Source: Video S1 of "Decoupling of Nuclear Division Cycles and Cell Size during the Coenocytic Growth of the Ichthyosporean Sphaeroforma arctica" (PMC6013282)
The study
The authors work with Sphaeroforma arctica, an ichthyosporean (a unicellular relative of animals) that forms coenocytes, cells with many nuclei in one shared cytoplasm. They vary the nutrient concentration of the medium and examine nuclear division cycles and cell size, using flow cytometry, Coulter counter and microscopy.

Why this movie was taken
Most of the size measurements used fixed cells, so live cells were filmed to rule out effects of fixation. A saturated (starved) culture was diluted 500-fold into fresh medium at time zero and kept at 12 °C. Four panels, left to right, each show a representative cell in marine broth at 1x, 1/2x, 1/4x or 1/16x strength, diluted with artificial seawater. The images are greyscale and appear to be transmitted light; no fluorescent marker is described for the live imaging, and nuclei could not be followed. 40x air objective, one image every 15 min for 36 h; clock in hours:minutes at top left. Scale bar 10 µm.

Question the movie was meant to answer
How does the size of living cells behave over time in each medium, and does it differ between nutrient concentrations?

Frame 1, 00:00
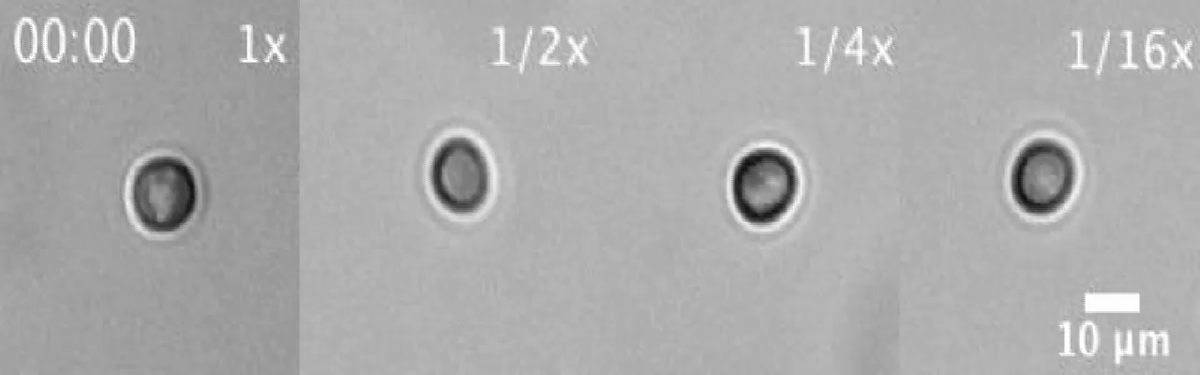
Each panel holds one walled *Sphaeroforma arctica* cell, newly moved from starvation into fresh medium. In this ichthyosporean, nuclei are known to divide in rounds without cytokinesis, so a growing cell becomes a coenocyte, with many nuclei sharing one cytoplasm inside one wall. Other work shows that a mature coenocyte eventually partitions into single cells and releases them. Until then, a larger volume means the cell has taken up nutrients or water, made cytoplasm and expanded its wall and membrane, without necessarily revealing how many nuclei it holds. The experiment varies food supply while temperature stays at 12 °C, to ask whether live cells grow at a rate set by nutrients, and so whether size could be uncoupled from nuclear division.

At time zero the cells are fairly well matched: each is a compact body about 11–12 µm in diameter. The 1/2x cell is about 10–15% smaller in volume than the others, so its later size needs reading with that in mind. The cells are close to round, as expected for a *Sphaeroforma* coenocyte (PMC8963540); their oval look comes mostly from the movie being displayed stretched by about a quarter in one direction. None shows internal partitions or daughter cells. The refractile edge fits a dense, walled cell, though diffraction exaggerates its thickness. The cells are probably still in their starved, non-growing state with few nuclei, but nuclei cannot be counted here.

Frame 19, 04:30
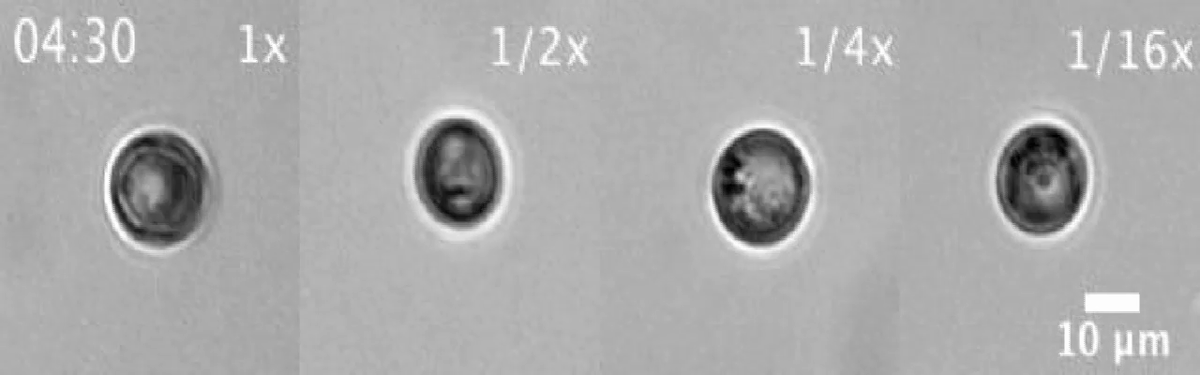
All four cells leave dormancy almost at once and swell, with no obvious lag and little sign yet that food supply sets the pace. Each goes from about 11–12 µm to 17–18 µm in diameter, roughly a threefold rise in volume, and the 1/16x cell nearly keeps up with the 1x cell. The swelling is fastest at the very start, with volume rising about 1.5- to 1.75-fold in the first hour, and slows through the interval, without division.

A threefold gain in 4.5 h at 12 °C, front-loaded in this way, is fast for biosynthesis alone, so water uptake, probably with vacuole expansion, likely contributes alongside early growth on stored reserves or fresh nutrients. The wall must be yielding or being extended to allow it. The uniform, refractile interior gives way to dark patches and pale regions that keep rearranging, by 00:45 in the richer media and about 01:30 in 1/16x. These may be vacuoles, lipid droplets and reorganising cytoplasm, though focus also affects their appearance. One cell per medium cannot establish that small delay.

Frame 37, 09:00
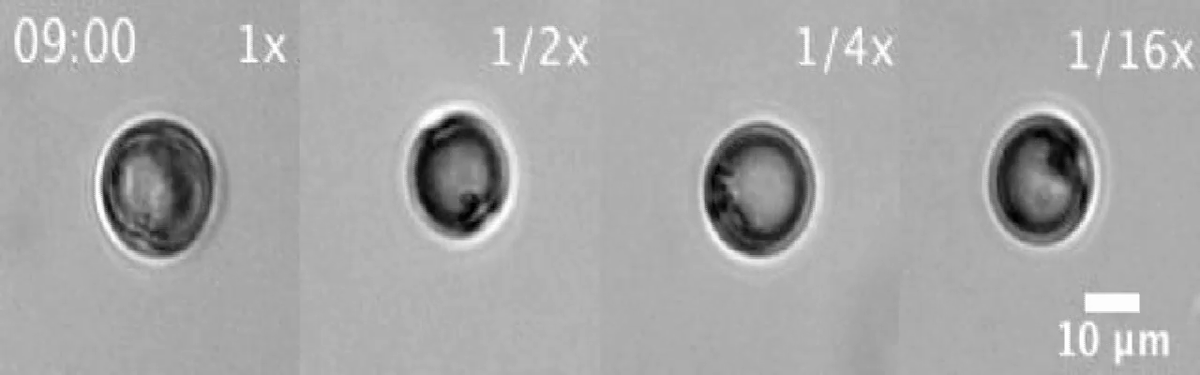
All four cells keep enlarging, but more slowly: each gains roughly 1.3- to 1.6-fold in volume, against about threefold in the first 4.5 h. That slowdown fits an initial rapid swelling giving way to steadier growth, in which cytoplasm, wall and membrane must be made. The 1x and 1/4x cells reach about 21 µm in diameter, but the 1/16x cell, at about 20 µm, has grown by a similar factor and exceeds the 1/2x cell, so food supply still does not visibly set the pace. Stored reserves, or nutrients that are not yet limiting, could explain this.

Inside the three diluted-medium cells, the mottled interior resolves into a smooth, pale centre with dark material around the edge. In 1/16x this happens by about 06:00, with a dark clump then settling to one side. Small vacuoles have probably merged into a large central one, pushing cytoplasm outward, although lensing through the round cell could mimic this. Such a layout would suit a coenocyte whose nuclei are known to sit along the cortex rather than in the interior (PMC13710129). The 1x interior stays more layered. No cell partitions, and nuclear divisions remain invisible.

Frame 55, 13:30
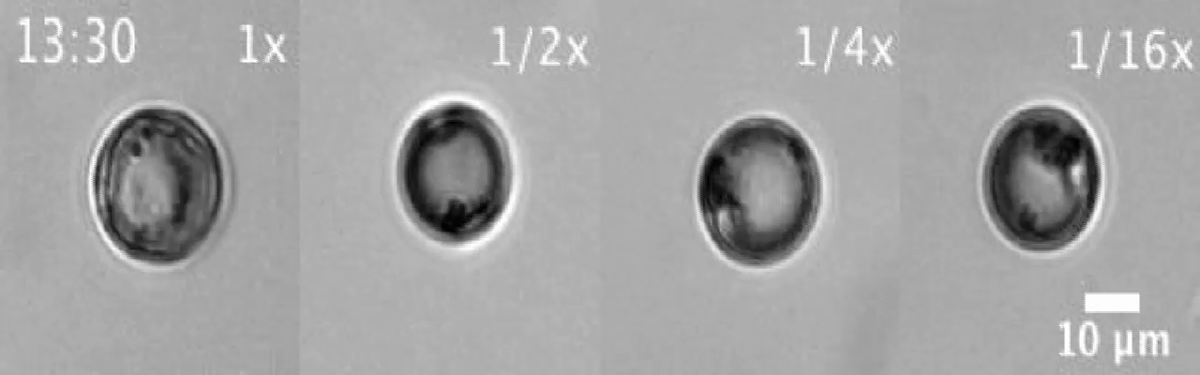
All four cells keep growing steadily and undivided, and food supply still does not rank them. Each gains about 1.35- to 1.5-fold in volume, close to the previous interval, so growth has probably settled into a sustained phase of making cytoplasm, wall and membrane. The 1x cell is now largest, about 24 µm in diameter, but the 1/16x cell (about 22 µm) matches or slightly exceeds the 1/2x cell (about 21 µm) and lies close to 1/4x (about 23 µm). With one cell per medium, a small lead for 1x could be individual variation. Even the dilute medium, perhaps with stored reserves, apparently still supports near-full growth.

In the diluted-medium cells, the pale centre persists while dark clumps slowly change shape along the periphery, becoming bolder in 1/16x from about 12:00. Such off-centre, moving material favours cytoplasm displaced by a large vacuole over lensing alone, though its identity is unproven. The 1x interior remains layered, but a few small, dark rounded bodies appear at the border of its pale region from about 12:45. They could be vacuoles, droplets or nuclei, which this contrast cannot tell apart. No cell partitions, and whether nuclei are dividing remains unknown.

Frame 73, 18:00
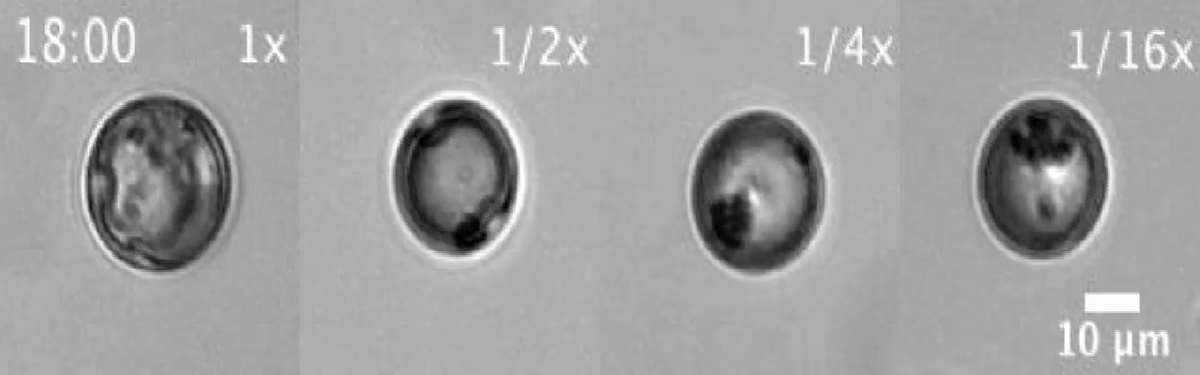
All four cells keep growing undivided, and the 1x cell is drawing gradually ahead, while the diluted media still do not rank. Each gains roughly 1.3- to 1.45-fold, close to the previous interval, so a doubling takes about 9–12 h. The 1x cell, at about 27 µm in diameter, now has about 1.3 times the volume of 1/4x and 1/16x (both about 24–25 µm), a lead built slowly since about 09:00. The 1/2x cell, smallest from the start, is about 24 µm. Rich medium may be helping, but one cell each cannot separate that from individual variation. Sustained expansion implies continued addition of wall and membrane, though volume alone cannot separate new cytoplasm from water in the vacuole.

The diluted-medium cells keep their pale centre while dark granular masses shift gradually around it. In 1/4x, the main mass moves along the periphery and then inward, while a smaller patch opposite moves separately. Their paths do not fit simple in-plane rotation, so peripheral cytoplasm is probably rearranging, although rolling in depth could contribute. In 1x, the rounded bodies become clearer, some as rings about 3 µm across with a paler core by 15:45, and move through the pale region. They may be small vacuoles, droplets or nuclei, but cannot be identified. No partitions form.

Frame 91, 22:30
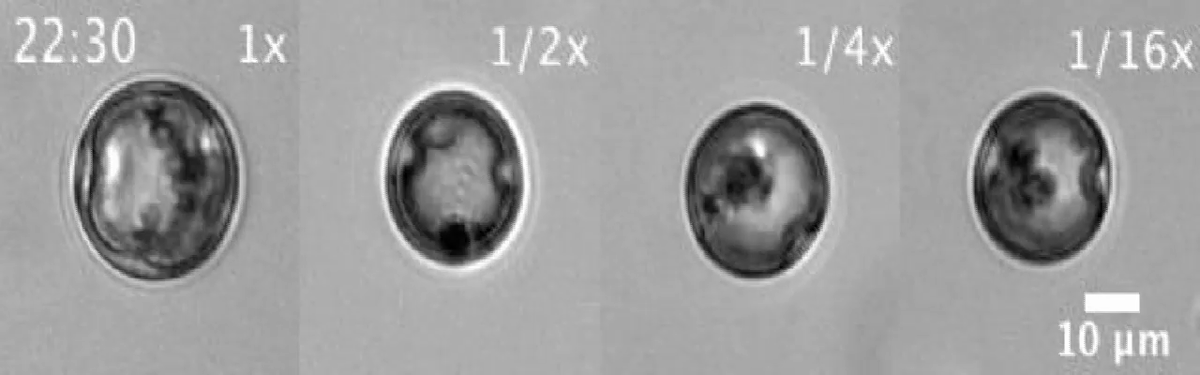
The 1x cell pulls further ahead while the diluted-medium cells slow, strengthening the hint that food supply limits growth. The 1x cell gains about 1.45-fold in volume, reaching roughly 31 µm in diameter. The 1/2x cell gains about 1.35-fold, and the 1/4x and 1/16x cells only about 1.2-fold, so all three end near 26–27 µm, at about 60–65% of the 1x volume. Shrinking reserves or depleted medium could explain this, but the three diluted cells remain almost equal despite very different nutrient levels. With one cell each, individual variation is still possible.

The interiors are also reorganising. The smooth pale centre becomes indented from the sides in 1/2x from about 19:30, and rounded bulges appear against the wall in 1/16x from about 21:00 and 1/4x by 21:45. Peripheral cytoplasm or new small vacuoles are probably pressing into the central vacuole. In 1/4x the dark mass loosens into strands around 21:00, then regathers nearer the centre, which rigid rolling alone cannot explain. In 1x, rounded ring-like bodies keep shifting through the pale region. No cell partitions, and the nuclei remain unresolved.

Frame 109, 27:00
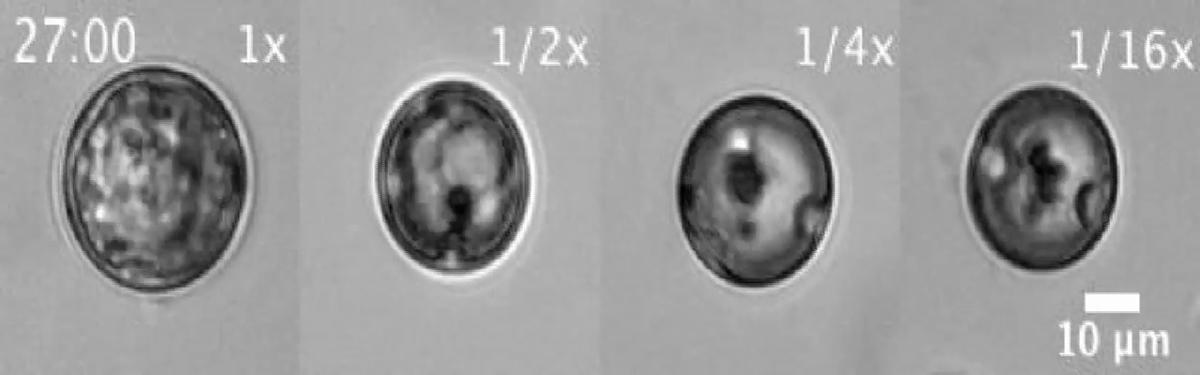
All four cells keep growing undivided, and the 1x cell extends its lead slightly, reaching about 34 µm in diameter after a roughly 1.4-fold volume gain. The three diluted-medium cells each gain about 1.3- to 1.35-fold, ending near 28–29 µm. The slowdown in 1/4x and 1/16x therefore did not persist, and the eightfold nutrient range from 1/2x to 1/16x still gives no clear ranking below 1x. Food may modestly affect growth, but one cell per medium cannot show it.

The 1x cell changes most inside: its few rounded bodies give way to many smaller ones across the pale region from about 23:15, and by 27:00 it is a fine mosaic. Its vacuole space is probably being subdivided by cytoplasm. Cellularization is an unlikely reading this early, since in full-strength medium at 12 °C coenocytes are known to grow until about 60 h before releasing daughters (PMC6855841), and no partitions are visible. In 1/2x, the smooth pale centre survives to 26:30, then becomes lobed by 27:00 as the dark clump moves inward from the wall. In 1/4x, the dark mass condenses, while wall-side bulges become more sharply rounded in 1/4x and 1/16x, consistent with cytoplasm or small vacuoles indenting the central vacuole. Nuclei remain unresolved.

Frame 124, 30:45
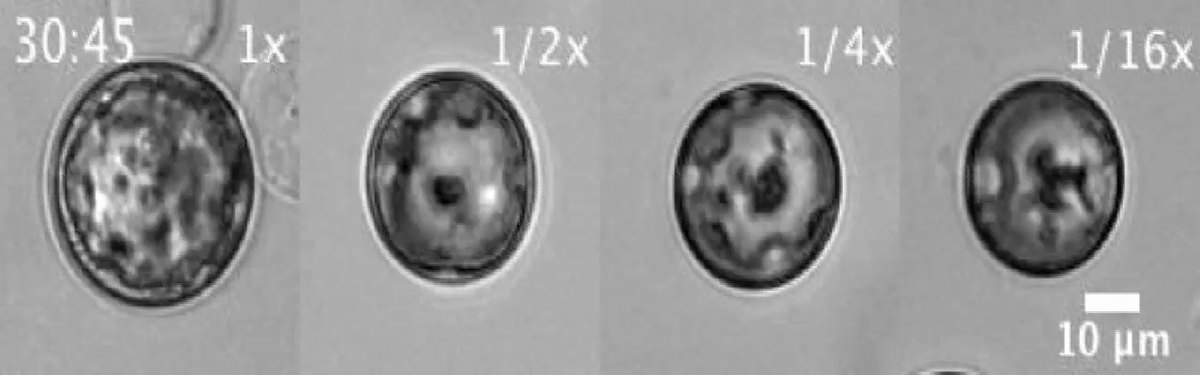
All four cells keep growing undivided, and growth now begins to follow nutrient level. Over 3.75 h the 1x and 1/2x cells gain about 1.35-fold in volume, the 1/4x cell about 1.25-fold and the 1/16x cell about 1.2-fold. The 1x cell reaches about 38 µm in diameter. The 1/2x cell, smallest at the start, has overtaken 1/4x, at about 32 against 31–32 µm, and 1/16x is about 30 µm. The differences are small, and one cell per medium cannot confirm them.

In 1/4x, one or two wall-side bulges become a ring of scalloped mounds from about 29:30, while the dark mass settles centrally. Peripheral cytoplasm is probably thickening into the central vacuole, perhaps around nuclei, though these remain unseen. In 1/2x, the dark clump leaves the wall by about 29:00 and ends near the centre. In 1x the mosaic persists, and bright granules begin to line one side of the cortex from about 30:00, perhaps lipid droplets or small vacuoles; no partitions form. Pale rounded outlines arrive beside the 1x cell between 29:30 and 29:45. They may be emptied walls or neighbours that drifted in, and they were not released by this cell, which stays intact and keeps growing.

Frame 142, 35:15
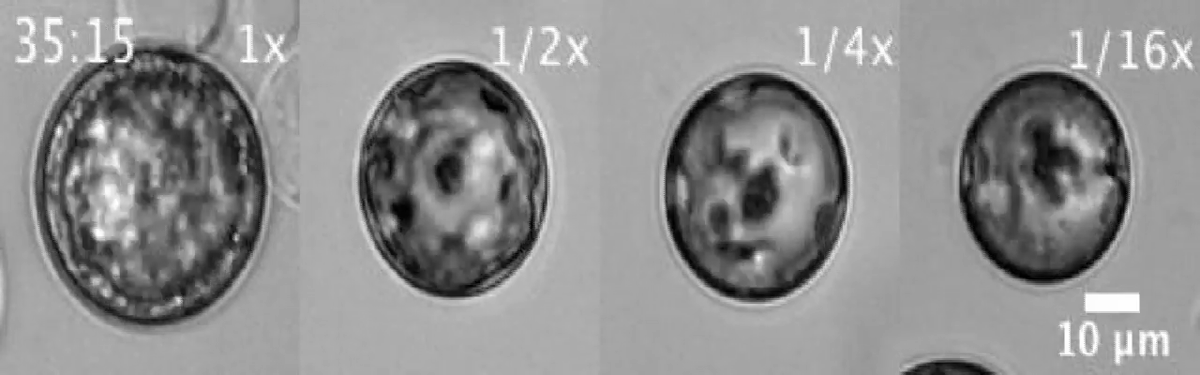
All four cells keep expanding undivided, and the late effect of food supply looks stronger and graded. Over 4.5 h, the 1/16x cell again gains only about 1.2-fold in volume, against about 1.3-fold for 1/4x, 1.35-fold for 1/2x and 1.4- to 1.5-fold for 1x. The 1x cell is now about 43 µm in diameter, roughly 2.4 times the volume of 1/16x (about 32 µm), with 1/2x (36 µm) and 1/4x (35 µm) between. Depleted reserves or medium could explain why the difference is greatest late, but each condition is one cell.

In the 1x cell, the bright granules that lined one side of the cortex extend into a beaded row around most of the visible periphery by about 33:00. They may be lipid droplets or small vacuoles in thickening cortical cytoplasm. Nuclei are unseen, and no partitions cut inward. In 1/2x, new dark patches ring the central clump from about 34:30, so peripheral cytoplasm is probably reorganising. The large wall-side bulge in 1/16x rounds up by 33:45, then shrinks to a notch by 35:15, favouring a reversible cytoplasmic or vacuolar rearrangement over early cellularization.

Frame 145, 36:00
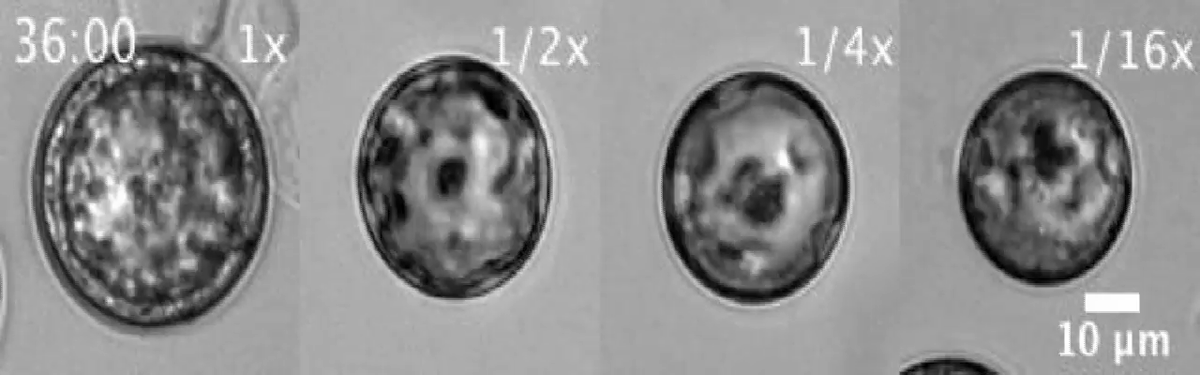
All four cells are still expanding undivided when the movie ends, adding about 4–8% in volume over these 45 minutes, as expected if doubling takes several hours. The 1x cell ends near 44 µm in diameter and the 1/16x cell near 33 µm, roughly 50-fold and 20-fold above their starting volumes. A 16-fold nutrient dilution therefore leaves this cell only a little more than one volume doubling behind; about a third of that gap had opened by 18 h and the rest came later. Food probably modulates growth, mostly late, but one cell per medium cannot establish how strongly.

The cytoplasm keeps rearranging within minutes. In 1/4x, neighbouring dark bodies draw together into one central clump. In 1/2x, the central clump stays put while smaller patches shift around it, so the cell is not simply rolling. In 1/16x, the notch gives way to a pale wall-side bulge by 35:45, supporting reversible remodelling, and the pale interior turns finely mottled. The 1x cortical granules persist without inward partitions. Cellularization is not seen, and with nuclei unresolved, this movie cannot relate size to nuclear division.

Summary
*Sphaeroforma* cells grow as walled coenocytes: known from other work, nuclei divide repeatedly without cytokinesis while cytoplasm, membrane and wall expand around them. Four similar starved cells, nearly round and about 11–12 µm in diameter, leave dormancy almost immediately. Each roughly triples in volume by 04:30, fastest in the first hour, probably through water uptake plus early growth on reserves or fresh nutrients. Slower, sustained expansion follows, about 1.3- to 1.6-fold per 4.5 h until 18:00. By 09:00 the diluted-medium cells show a smooth pale centre, probably a large vacuole, with displaced cytoplasm around it.

From about 12:45 the 1x cell shows a few rounded bodies about 3 µm across, unidentified. From about 19:30 the interiors of the diluted-medium cells remodel: bulges indent the pale centre and dark masses move inward. The 1x cell becomes a mosaic by 27:00, and bright granules line its cortex from about 30:00, reaching around most of it by 33:00. The 1x cell draws ahead gradually from about 09:00, clearly so by 22:30, and 1/16x lags from about 27:00. At 36:00 they measure roughly 44 and 33 µm in diameter, about 50- and 20-fold their starting volumes. No cell partitions or releases daughters.

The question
The movie answers this partly. Live cell size clearly rises in every medium, without visible shrinkage, lasting pauses or division, so growth is not a fixation artefact (00:00 to 36:00). At 09:00 sizes do not follow nutrient level. By 18:00 the 1x cell has about 1.3 times the volume of 1/4x and 1/16x, and by 22:30 the diluted-medium cells are nearly equal at about 60–65% of it. The 1/2x cell overtakes 1/4x near 27:00. In the last 6 h volume doubles in about 7–8, 9, 11 and 16 h from richest to poorest medium. By 36:00 the cells rank with nutrient concentration: 1x is largest (44 µm), then 1/2x (37 µm), 1/4x (35 µm) and 1/16x (33 µm), with about a 2.5-fold volume difference between extremes. About two-thirds of that gap, in doublings, opens after 18:00. The trend supports nutrient-dependent growth, but one chosen cell per medium cannot establish its size. Nuclear cycles are not visible.

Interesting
1. Early swelling barely depends on nutrients. All cells roughly triple in volume within 4.5 h, gaining 1.5- to 1.75-fold in the first hour, so exit from starvation may rely on water uptake and reserves. I am confident of the swelling, less of the cause. Test it in nutrient-free seawater and at altered osmolarity, measuring dry mass by quantitative phase imaging.

2. Cells stay nearly spherical throughout. All four look like ovals aligned the same way, but the display is stretched by about a quarter; allowing for that they remain close to round, as reported for these coenocytes (PMC8963540), while surface area rises roughly 7- to 14-fold. Wall growth is probably distributed over the surface rather than confined to a tip. I am fairly confident of the shape, moderately of the mechanism. Pulse-chase labelling of wall polymers would show where new wall enters.

3. Internal organisation differs between media. The 1x cell becomes a mosaic with cortical granules, while the diluted-medium cells keep larger pale regions. Rich food may increase cytoplasm or lipid storage, so volume could understate differences in biomass. Confidence is low, with one cell each and focus effects. Test with vacuole, lipid and nuclear dyes in many cells, compared at equal size and age.

